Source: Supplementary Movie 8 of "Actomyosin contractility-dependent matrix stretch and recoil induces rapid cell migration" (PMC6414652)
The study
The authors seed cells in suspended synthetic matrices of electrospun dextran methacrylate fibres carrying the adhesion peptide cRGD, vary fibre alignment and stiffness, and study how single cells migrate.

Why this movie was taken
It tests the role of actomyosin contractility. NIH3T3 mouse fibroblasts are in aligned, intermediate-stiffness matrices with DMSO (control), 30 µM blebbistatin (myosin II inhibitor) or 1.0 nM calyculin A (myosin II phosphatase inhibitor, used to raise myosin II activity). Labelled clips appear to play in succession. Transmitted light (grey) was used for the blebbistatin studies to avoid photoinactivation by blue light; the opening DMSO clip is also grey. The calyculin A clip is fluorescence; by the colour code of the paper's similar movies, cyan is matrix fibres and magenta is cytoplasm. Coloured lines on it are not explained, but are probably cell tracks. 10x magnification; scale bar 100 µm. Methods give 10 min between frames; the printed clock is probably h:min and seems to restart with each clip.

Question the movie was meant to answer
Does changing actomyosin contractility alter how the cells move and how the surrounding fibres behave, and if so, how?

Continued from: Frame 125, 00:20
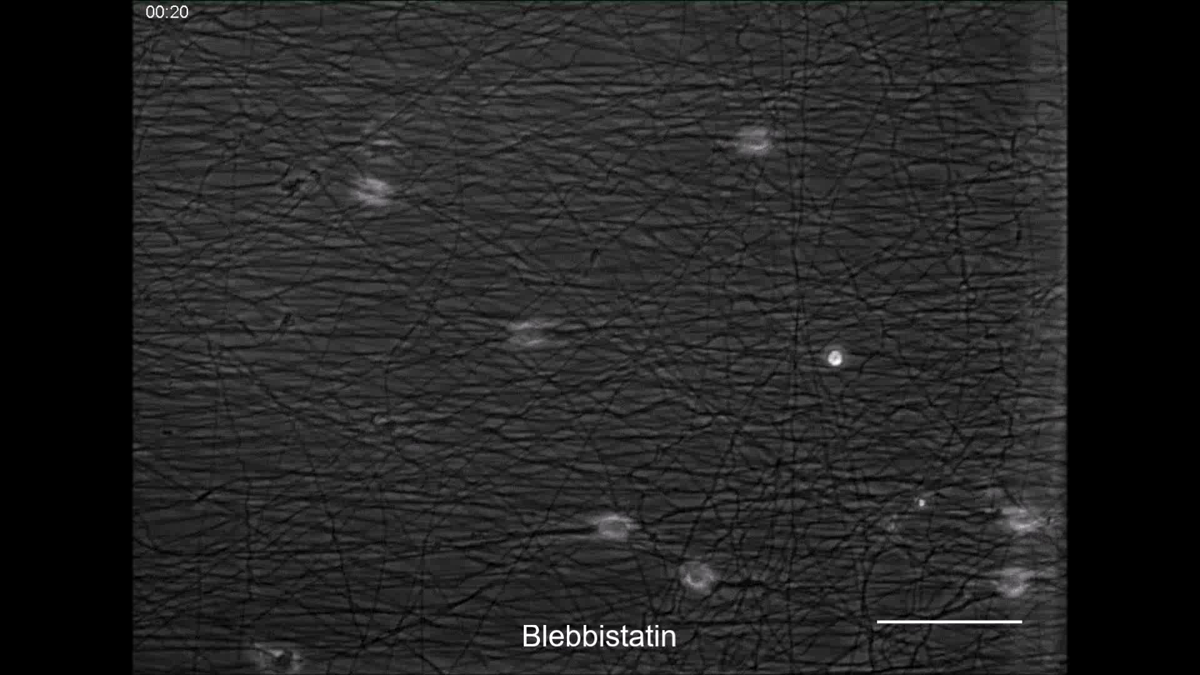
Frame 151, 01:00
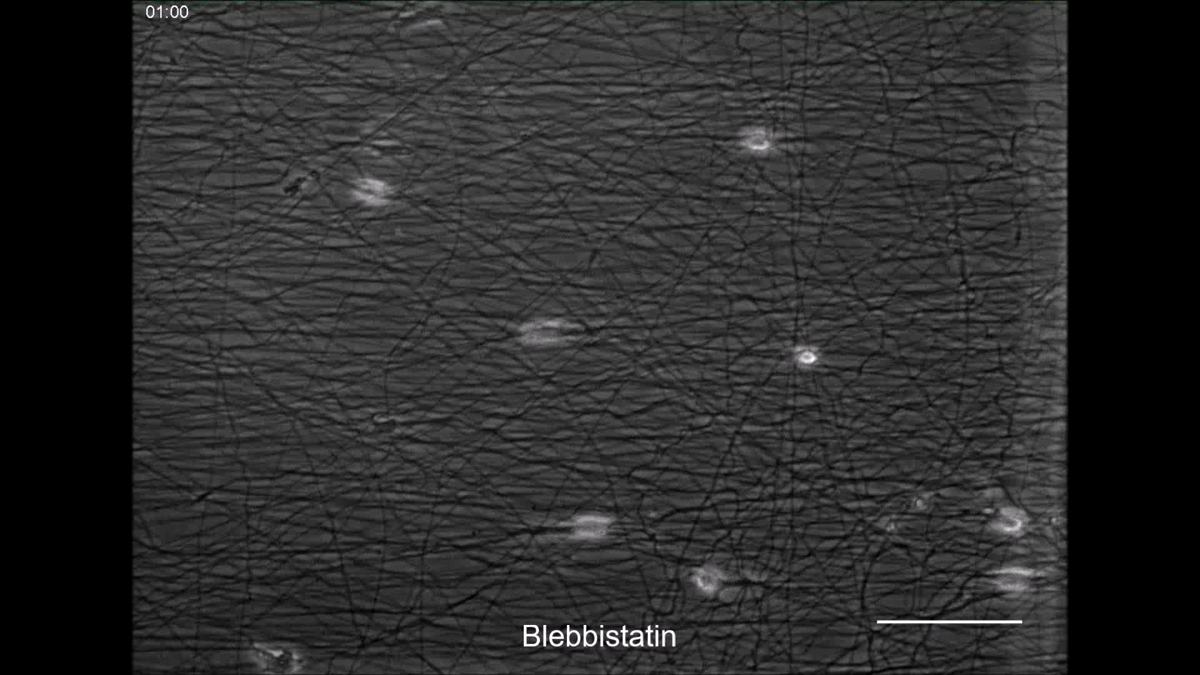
The blebbistatin-treated fibroblasts are creeping along the fibres without visible cycles of loading and recoil. The central cell lengthens from about 30 to 45 µm as it advances roughly 14 µm, and the elongated cell below it moves about 15 µm the opposite way in small steps, near 0.4 µm/min. Nearby fibre crossings stay put, so actin-driven protrusion with new cRGD contacts probably moves them with little stored strain. This resembles the slow DMSO crawler, so what is missing is mainly the pull on the mesh and the springs, though 1 h is short. Other spread cells barely travel.

The sphere covers about 12 µm by 00:30, stalls until 00:50, then shifts about 7 µm. It dims, becomes oval and gains faint material at its edges, suggesting late attachment after loose drift, although defocus could contribute.

Beside the lower rounded cell, a pale lobe appears beneath the dark strand, probably a protrusion, and the cell shifts about 5 µm along that strand. The strand itself persists and its crossings do not move, so it looks like a guide rather than a fibre being reeled in.

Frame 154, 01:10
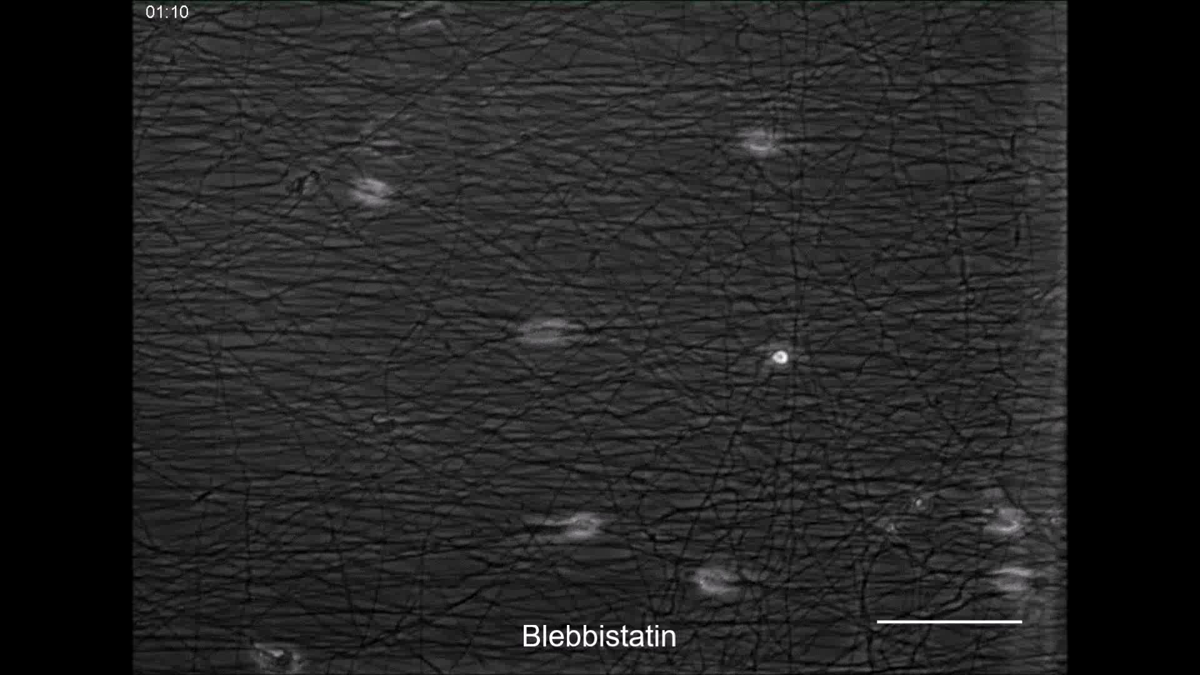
The blebbistatin-treated sphere has lost its tentative hold and moved again without taking the mesh with it. It travels about 18 µm along the fibre axis in this one step, passing a crossing strand that stays in place, and regains a crisp, round, refractile rim as the faint material at its edges disappears. This corrects the earlier suggestion of late attachment: any adhesion was probably brief and weak, and the shift fits loose rolling or drift better than recoil, although a local recoil between frames cannot be excluded.

The spread fibroblasts move much less. The elongated lower cell advances about 6 µm, with a thin extension ahead of its compact body, as expected if protrusion leads and the body follows. Its rounded neighbour moves a similar distance towards its pale lobe, which is no longer distinct, so the body may have flowed into a protrusion. The central cell pauses. Widespread fibre recoil is still absent, so large displacements alone do not indicate strain release.

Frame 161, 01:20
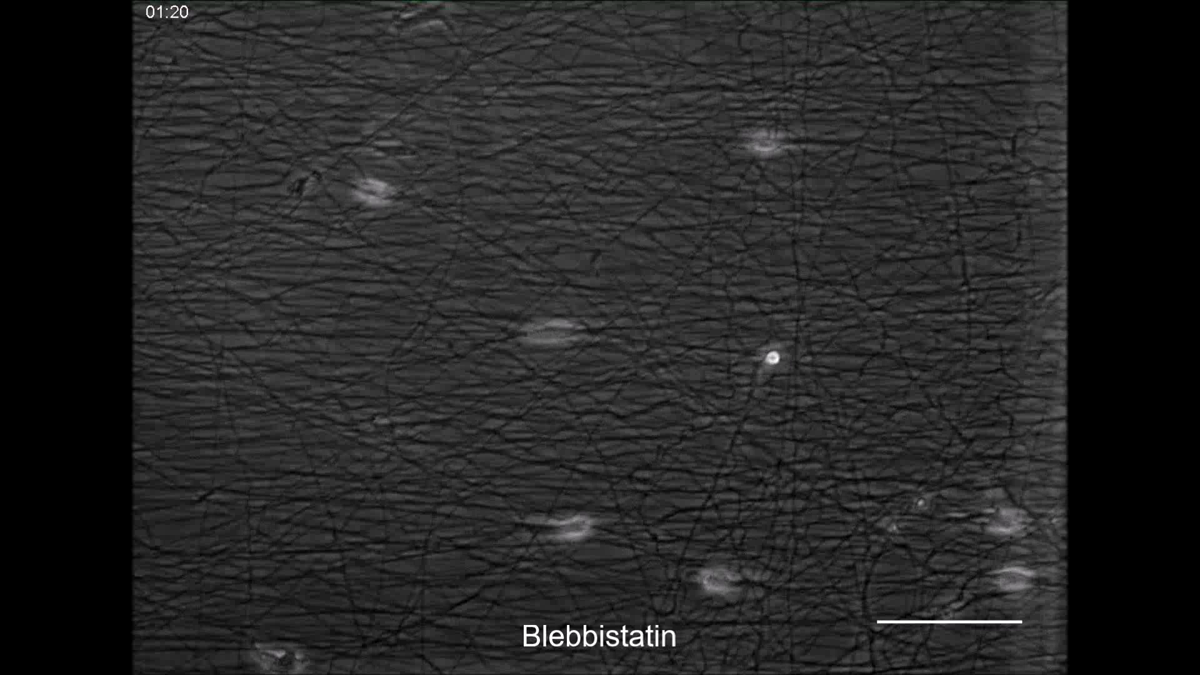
The blebbistatin-treated fibroblasts continue to crawl without springing. The elongated lower cell shows this best: the tip of its thin extension stays almost in place while its body and rear move about 6 µm toward it, again at roughly 0.6 µm/min. This supports the protrusion-first reading. The extension probably holds cRGD through integrins while the body catches up, either because residual contractility pulls it or because rear adhesions turn over. Fibre crossings nearby stay put, so little strain seems to be stored or released.

The central cell resumes a slow advance of about 3 µm, with fibres still outlining its long, lens-like body, and the upper-right cell shifts about 5 µm. The others barely move.

The sphere slows from about 18 to 5 µm per step, still in the same direction. A faint streak beside it now follows an oblique strand. This could be a thin process catching that fibre, or the strand lit by the refractile cell, so reattachment is uncertain.

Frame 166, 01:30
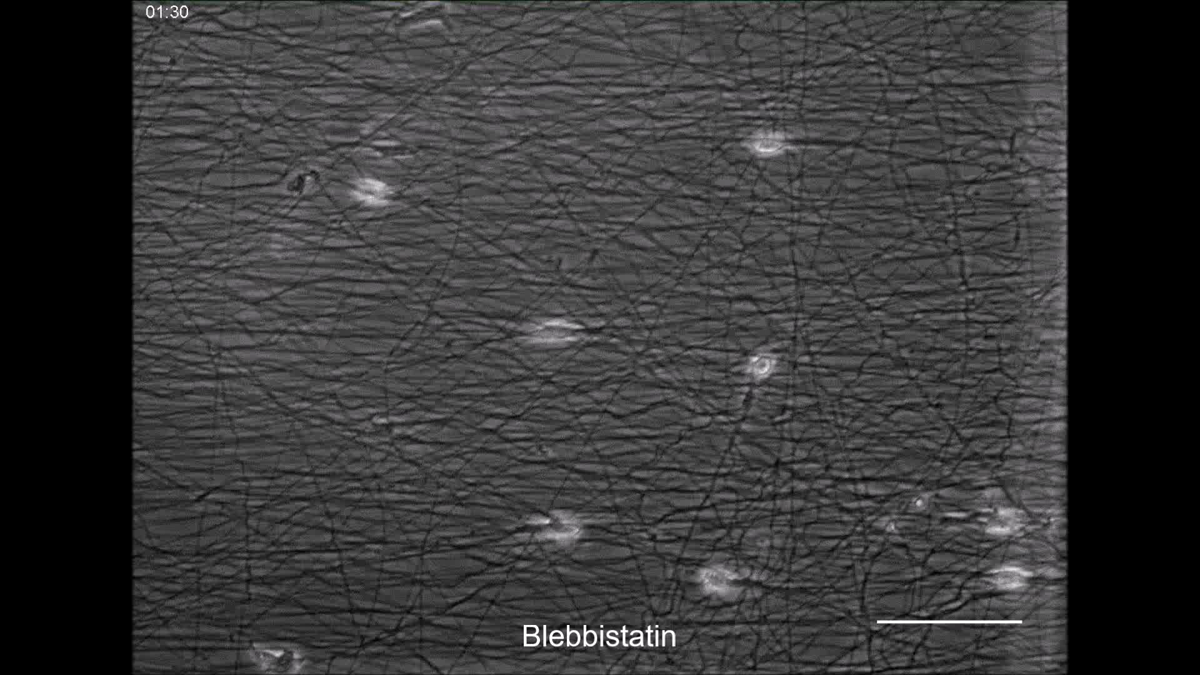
The blebbistatin-treated sphere has probably caught the oblique strand. It leaves its path along the main fibre axis and shifts about 9 µm down that strand, toward the faint streak seen at 01:20, while its compact bright disc becomes a broader ring with a ragged halo. This favours the streak having been a thin process on cRGD, with actin-driven protrusion starting to spread the cell. Illumination and focus also changed across the field, which could exaggerate the broadening and the darker segment of strand beside it, and its last apparent attachment failed.

The elongated lower cell keeps drawing its body toward a nearly fixed front: its rear advances another 7 µm or so, and it is now shorter and rounder. So a body can still follow its protrusion with myosin II inhibited, perhaps through residual contractility or adhesion turnover. Other spread cells move about 4 µm or less, and nearby fibre crossings hold their positions, so there is still no visible mesh recoil.

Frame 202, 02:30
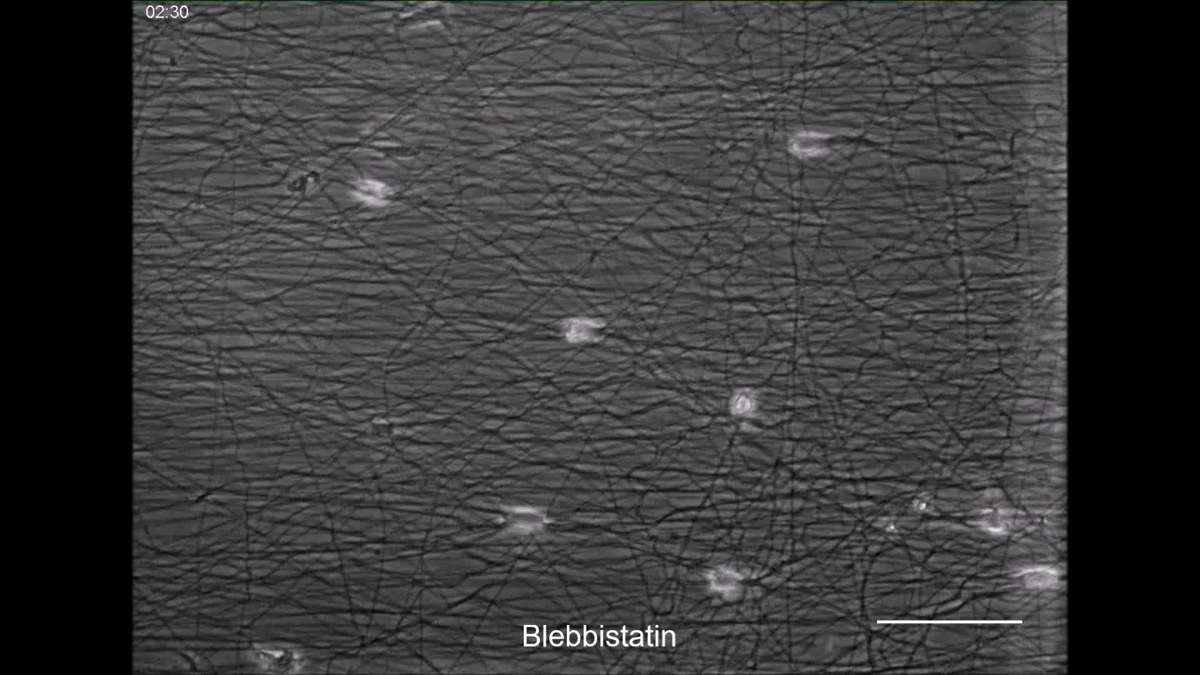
The blebbistatin-treated fibroblasts are now migrating by sustained crawling, with no visible cycle of fibre loading and recoil. Over this hour the upper-right cell advances about 28 µm and the lower of the two right-edge cells about 20 to 25 µm, in small steps along the fibres, while neighbouring crossings hold their places to within a fraction of a micrometre. By the equivalent time, DMSO cells had already sprung several times. This supports myosin II-stored strain as the source of the jumps, though fields differ.

The central cell draws in its rear faster than its front advances, shortening from about 45 to 30 µm. The lower elongated cell renews its front, moving about 26 µm and regaining a drawn-out shape. So protrusion and body catch-up repeat, probably through actin polymerisation, adhesion turnover and perhaps residual contractility.

The sphere follows the oblique strand, averaging 0.5 µm/min but slowing to about 0.2 µm/min near 02:00 before speeding up again. It stays compact rather than spreading, and at 02:10 a thin pale process reaches ahead of it along the strand, which supports adhesion. Its broader halo at 02:30 may be small protrusions or focus. Guided crawling seems likelier than drift.

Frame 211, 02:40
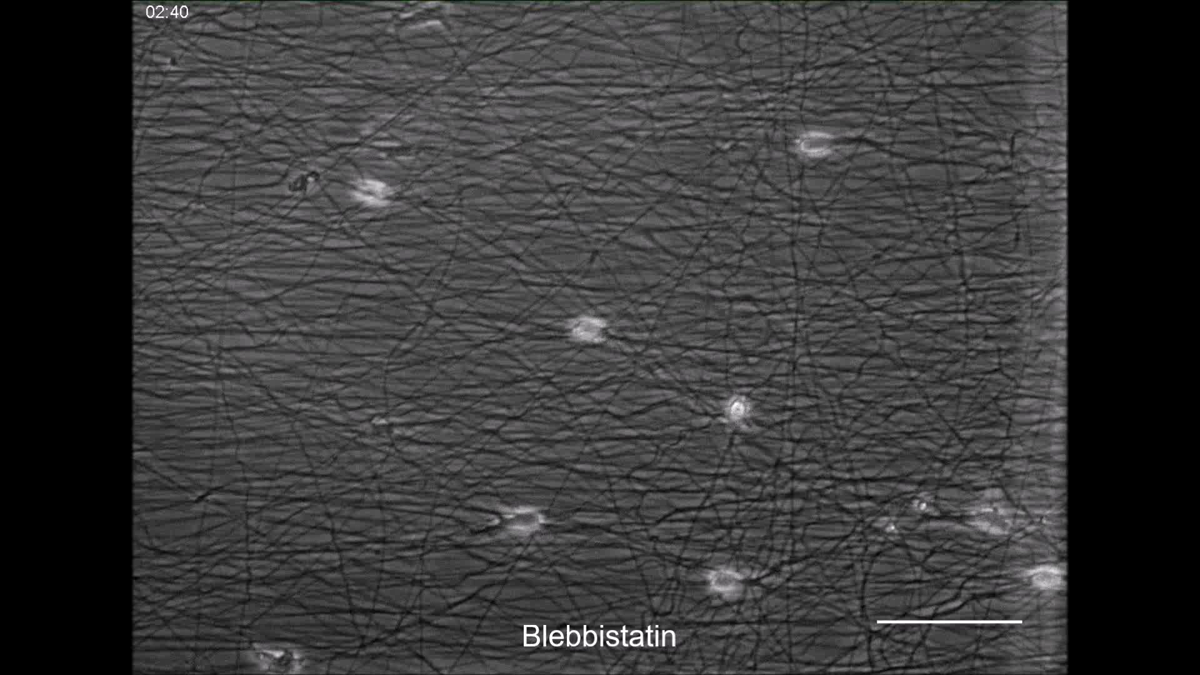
The blebbistatin-treated fibroblasts keep crawling in small steps, still without a spring. The upper-right, central and lower right-edge cells each advance about 4 to 6 µm along the fibres while nearby crossings hold their places. The central cell's rear moves up a little more than its front, leaving it rounder, so body catch-up continues, probably through rear adhesion turnover with some residual contractility. A dark strand ahead of the upper-right cell persists as the cell closes on it. It could be a bundled guide fibre or one under slight load, so low traction is a better reading than none.

The sphere moves about 5 µm further along its oblique path. Its centre is compact and bright again, but part of the ragged halo remains, as if a few small protrusions still probe the fibres. This supports continued guided movement rather than full spreading. The other right-edge cell becomes dimmer and more diffuse, which could be flattening or defocus, while the lower elongated and upper-left cells barely travel.

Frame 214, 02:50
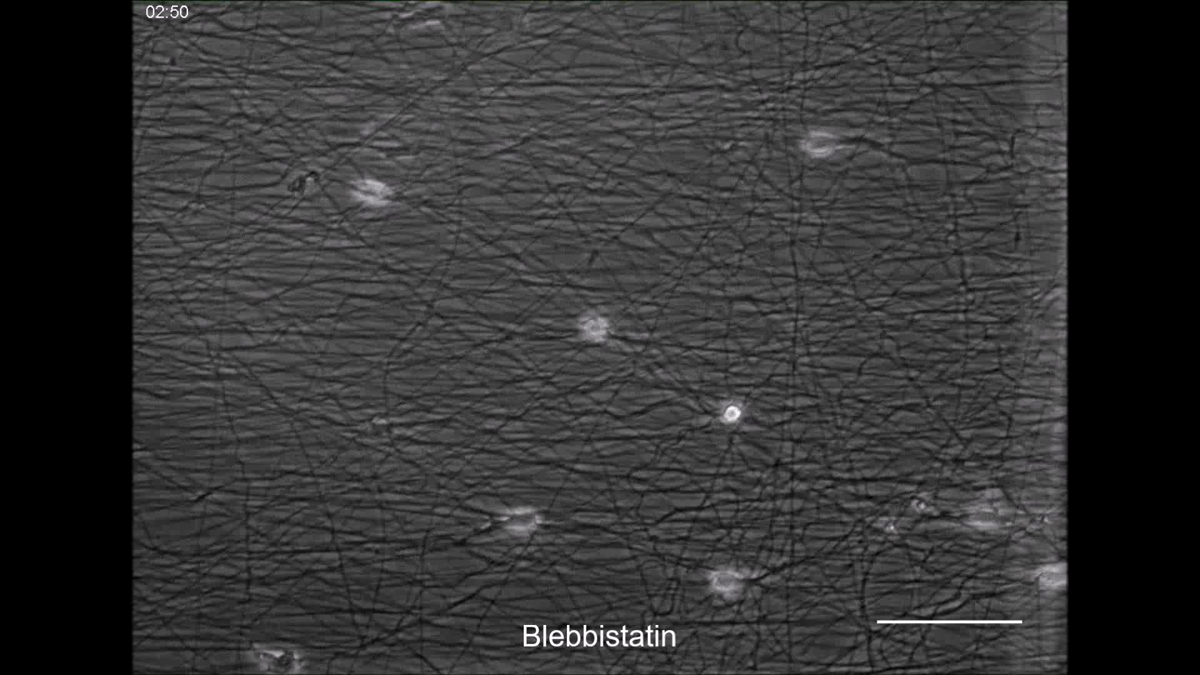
The blebbistatin-treated fibroblasts still advance in small steps with no spring. The central cell moves about 5 µm, the lower right-edge cell about 5 µm as it starts to leave the field, and the upper-right cell about 3 to 4 µm, while nearby fibre crossings hold their places. The central cell is now nearly round, yet it keeps its pace without disturbing the strands. So its rounding looks like gradual retraction of its rear, not the abrupt compaction that accompanied recoil in DMSO.

The sphere shifts another 5 µm or so along its oblique path and becomes a clean, bright ring as the rest of its ragged halo disappears. Losing it fits withdrawal of small protrusions, though focus could contribute. Steady movement by so round a cell suggests few, short-lived adhesions, and loose drift remains possible.

The diffuse right-edge cell and the remaining spread cells barely travel.

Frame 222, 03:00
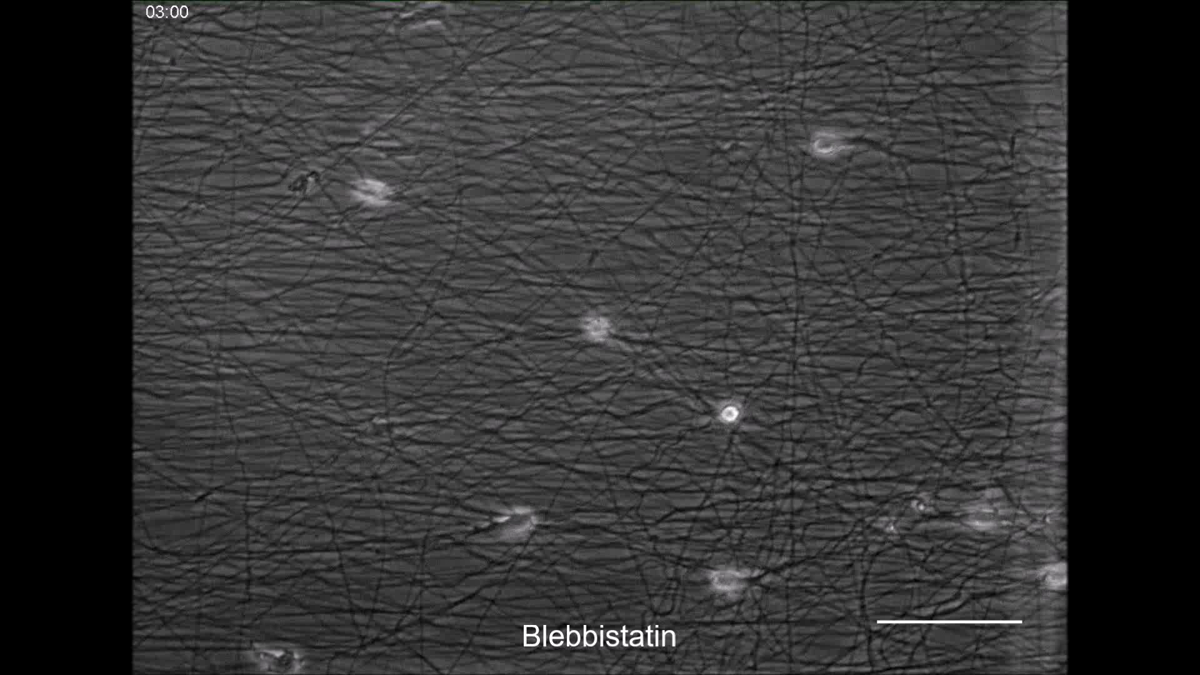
The blebbistatin-treated fibroblasts are still crawling without springing, and the sphere has nearly stopped. It shifts only 1 to 2 µm, after about 5 µm per step earlier, while staying bright and round. A stall fits a cell held by a few contacts at least as well as loose drift.

A pale streak now stands out along the oblique strands between the sphere and the central cell. It could be a thin protrusion from either cell, or those fibres being drawn straighter by weak residual traction; slight focus change could also reveal it. The two cells are not being pulled together quickly: the central one advances only about 2 µm.

The upper-right cell moves about 5 µm toward its dark strand, compact behind a tapered front, with nearby crossings in place, so it seems to be following that strand rather than reeling it in. The lower elongated cell mainly reshapes, broadening on one side, probably through local protrusion. Across these 3 h, weakened myosin II leaves movement possible but visible recoil absent.

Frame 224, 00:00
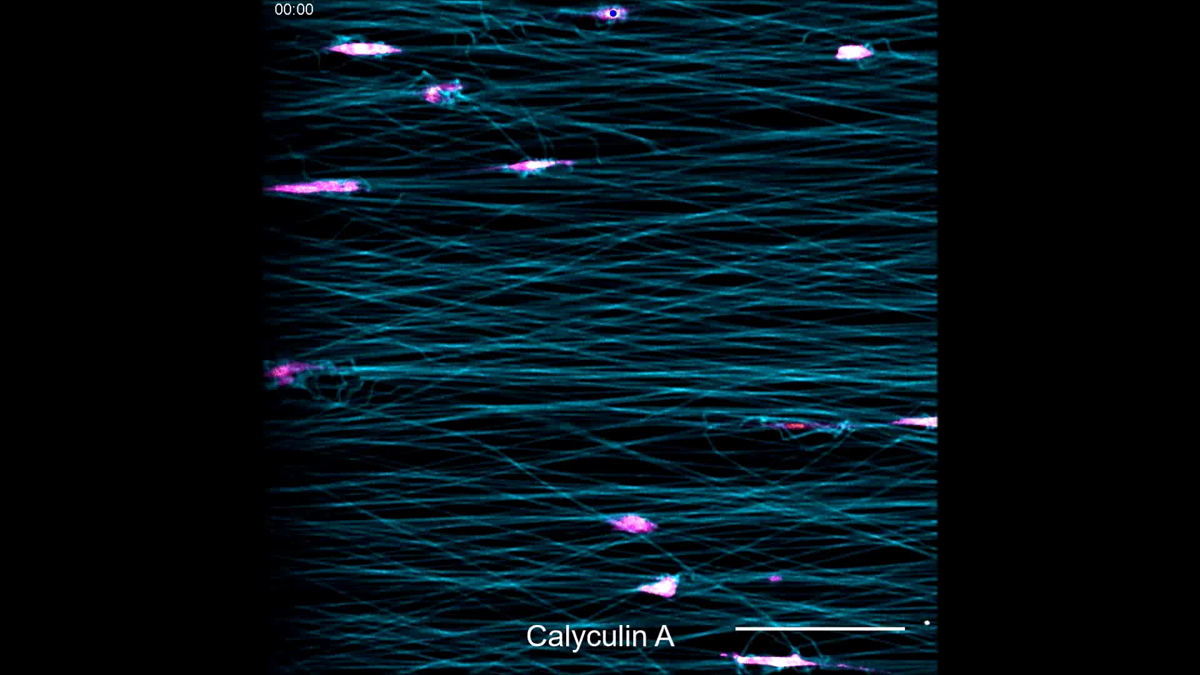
A new field of fibroblasts begins here under 1.0 nM calyculin A, so differences from the blebbistatin clip are not changes within one population. By inhibiting PP1 and PP2A, calyculin A keeps myosin light chain phosphorylated, so more myosin II can pull on actin. It also affects other phosphoproteins, so the effect may not be purely contractile.

Several cells already seem to have worked their fibres. Curled, looping strands gather at the ragged upper-left cell, beside the left-edge cell and at both ends of a slender cell near the right edge, while fibres away from cells run mostly straight and parallel. This suggests local recruitment, with the curls being slack drawn in by traction or left after release. Other cells, compact or spindle-shaped, have few curls.

Fluorescence resolves fibres better than transmitted light, so halos cannot be compared fairly across clips. If stored strain drives the jumps, springs and recoils should return here, though stronger pulling could also hold cells in place. The dot on the top cell probably starts a track.

